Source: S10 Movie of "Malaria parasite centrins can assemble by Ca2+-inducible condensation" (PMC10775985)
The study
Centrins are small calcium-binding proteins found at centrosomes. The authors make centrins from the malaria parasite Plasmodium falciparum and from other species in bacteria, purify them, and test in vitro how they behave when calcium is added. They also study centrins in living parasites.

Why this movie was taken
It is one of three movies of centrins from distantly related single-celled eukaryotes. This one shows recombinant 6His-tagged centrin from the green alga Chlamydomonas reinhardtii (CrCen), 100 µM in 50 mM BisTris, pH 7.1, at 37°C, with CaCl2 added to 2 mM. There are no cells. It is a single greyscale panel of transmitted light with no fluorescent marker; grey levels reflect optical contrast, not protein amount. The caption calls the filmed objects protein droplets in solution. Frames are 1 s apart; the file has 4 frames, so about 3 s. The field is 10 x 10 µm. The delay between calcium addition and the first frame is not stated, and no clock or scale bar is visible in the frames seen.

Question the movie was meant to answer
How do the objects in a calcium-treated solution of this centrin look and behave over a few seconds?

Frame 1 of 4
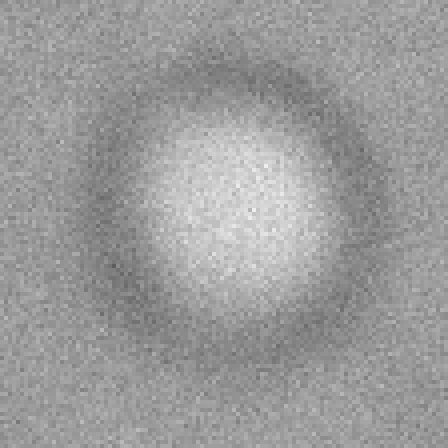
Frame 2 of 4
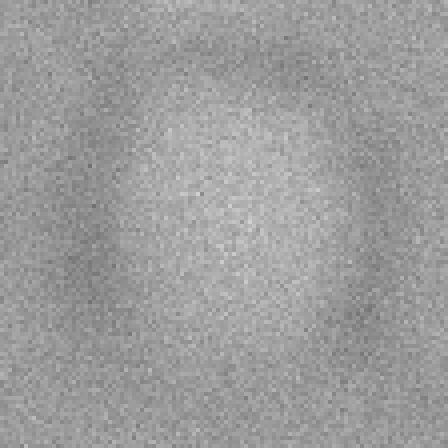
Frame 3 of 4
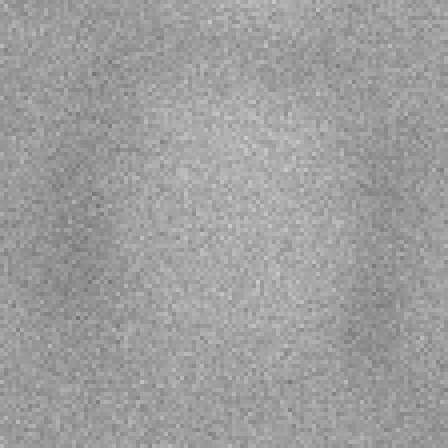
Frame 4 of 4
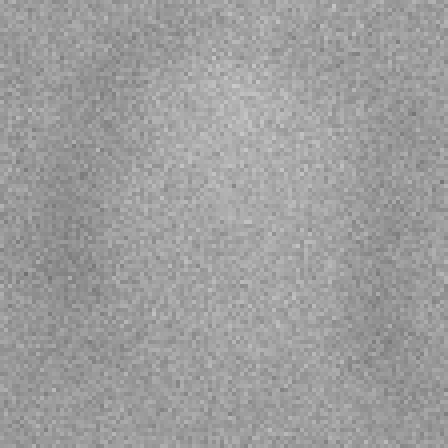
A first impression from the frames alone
A rounded centrin body turns within seconds into a broad, pale patch without leaving its place, probably by wetting glass. Seen: a compact body with a complete dark rim becomes paler and wider by the next frame and broader again in frame 3. The notes measure the outline growing from about 15 to 28 µm², with the centre shifting less than about 0.15 µm in the first second. Known: a free droplet of this size should wander about half a micrometre sideways per second, and liquid condensates can wet glass. Inference: the body touches a surface and spreads as a liquid, which says more about its material state than roundness alone. Main rival: a dense droplet a few micrometres wide could sink through focus at roughly a micrometre per second if it is moderately denser than buffer (my Stokes estimate). Settling could therefore produce fading on this time scale, although the lack of sideways wander argues against it.

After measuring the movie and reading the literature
Algal centrin droplet seems to spread in place
Within about a second, one round droplet of an algal centrosome protein fades and broadens where it sits, most likely because it wets the floor of its well, which is what the authors' own movie title says it shows.

The test that would settle this, a z-stack or side view of the droplet, does not exist: the authors took no z-stacks and report gradual focus drift. What follows is one droplet in four frames.

Seen: a droplet of purified algal centrin, a calcium-binding centrosome protein, loses more than half its central brightness in one second (56 to 26 grey levels above background). Its area above a fixed level rises from 14.0 to 19.3 and 21.9 µm2 by frame 3. This far exceeds noise, and the background is steady. At a stricter level the area does not grow steadily. By frame 4 the bright part has moved towards the top edge, so 'wider in place' holds for frames 1-3 only. The first reader missed that growth is nearly all along one axis: height 4.3 to 7.3 µm, width unchanged near 4.2 µm.

Inferred: the droplet wets the well floor, about 70% likely. In other movies, bright spots that stay put become paler and wider within two seconds in 17 of about 58 cases for PfCen1 and 11 of about 55 for human centrin 2. None of these regained its brightness in the next eight seconds. In hardened PfCen3, which the authors say no longer wets, it happens in 0 of about 96. The algal droplet passes the same test in frames 1-3.

Three results count against it. Moving droplets in the non-wetting movie also turn pale and wide (12 of about 120), so the look alone proves nothing. The algal droplet's dark rim falls to half strength, more than in nearly all the comparison events, as defocus would do. And comparison droplets tracked by hand were much smaller. Sinking out of focus therefore keeps about 20%. The one-axis shape does not rule it out, since blurred droplets can also look elongated.

The cause of that shape is untested; joining wetted material on two sides is a guess. The surface is probably non-binding polystyrene, as the Methods state, not glass.

The claim is already in print. The movie's title is 'Calcium-induced CrCen droplets display surface wetting' and the Fig 3 legend agrees, although its CrCen still shows no clear wetted disc. Outside centrins, droplets of other proteins are known to spread on glass (PMC10586374). Only the measurements and the one-axis shape of a single droplet are left as new, so interest is low.

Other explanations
(1) Sinking or focus drift of an unchanged sphere, about 20%. For: rim and core both fade, more than in nearly all control hits; authors admit gradual focus drift; out-of-focus droplet C in S3 frame 13 is pale and broad with a weak rim; 12 of about 120 moving spots in S6 do the same. Against: 0 of about 96 stationary S6 spots do it, and growth is along one axis. Elongation is not decisive: apparently defocused S8 blobs reach 1.31 and 5 of 14 moving S6 hits exceed 1.4, against 1.32 and 1.56 in CrCen frames 2-3 at half maximum.
(2) A second droplet arriving from the top edge and overlapping or fusing, about 7% as the whole cause, likely as a contributor in frame 4: a bright patch sits at the top edge from frame 2 and the brightest point ends there. It does not readily explain the frame 2 fading.
(3) Dissolution, under 3%: the object widens, and CrCen turbidity stays high until EDTA.
(4) Illumination change or repeated frames, under 1%.
Low wander is weaker evidence than the first reader stated, since a droplet near a wall diffuses slowly without wetting it (established knowledge).

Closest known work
PMC10775985 (source, opened): same protein, movie and conclusion. Left over: my numbers and the one-axis shape. PMC10586374 (opened, passages): nearest outside paper; macromolecular droplets wet and spread on common surfaces, Laf1 droplets partly wet glass by about 10 min and later wet it completely; differs in protein, surface and time scale. PMC11919390 and PMC8315427 (not opened, search abstracts only): condensate wetting on membranes and other substrates.

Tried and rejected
My first 3 s count (28/238, 31/322, 1/704 spot-frames) was replaced, because spot-frames overlap and CrCen fails a 3 s test in frame 4; the 2 s distinct-spot count is used instead. Rim strength as proof of wetting was rejected: it counts against it in CrCen. Elongation as proof against defocus was rejected as undecisive. One area threshold alone was rejected. Repeated frames, brightness drift and noise were rejected. Three centrin searches returned no other paper on centrin droplets wetting.

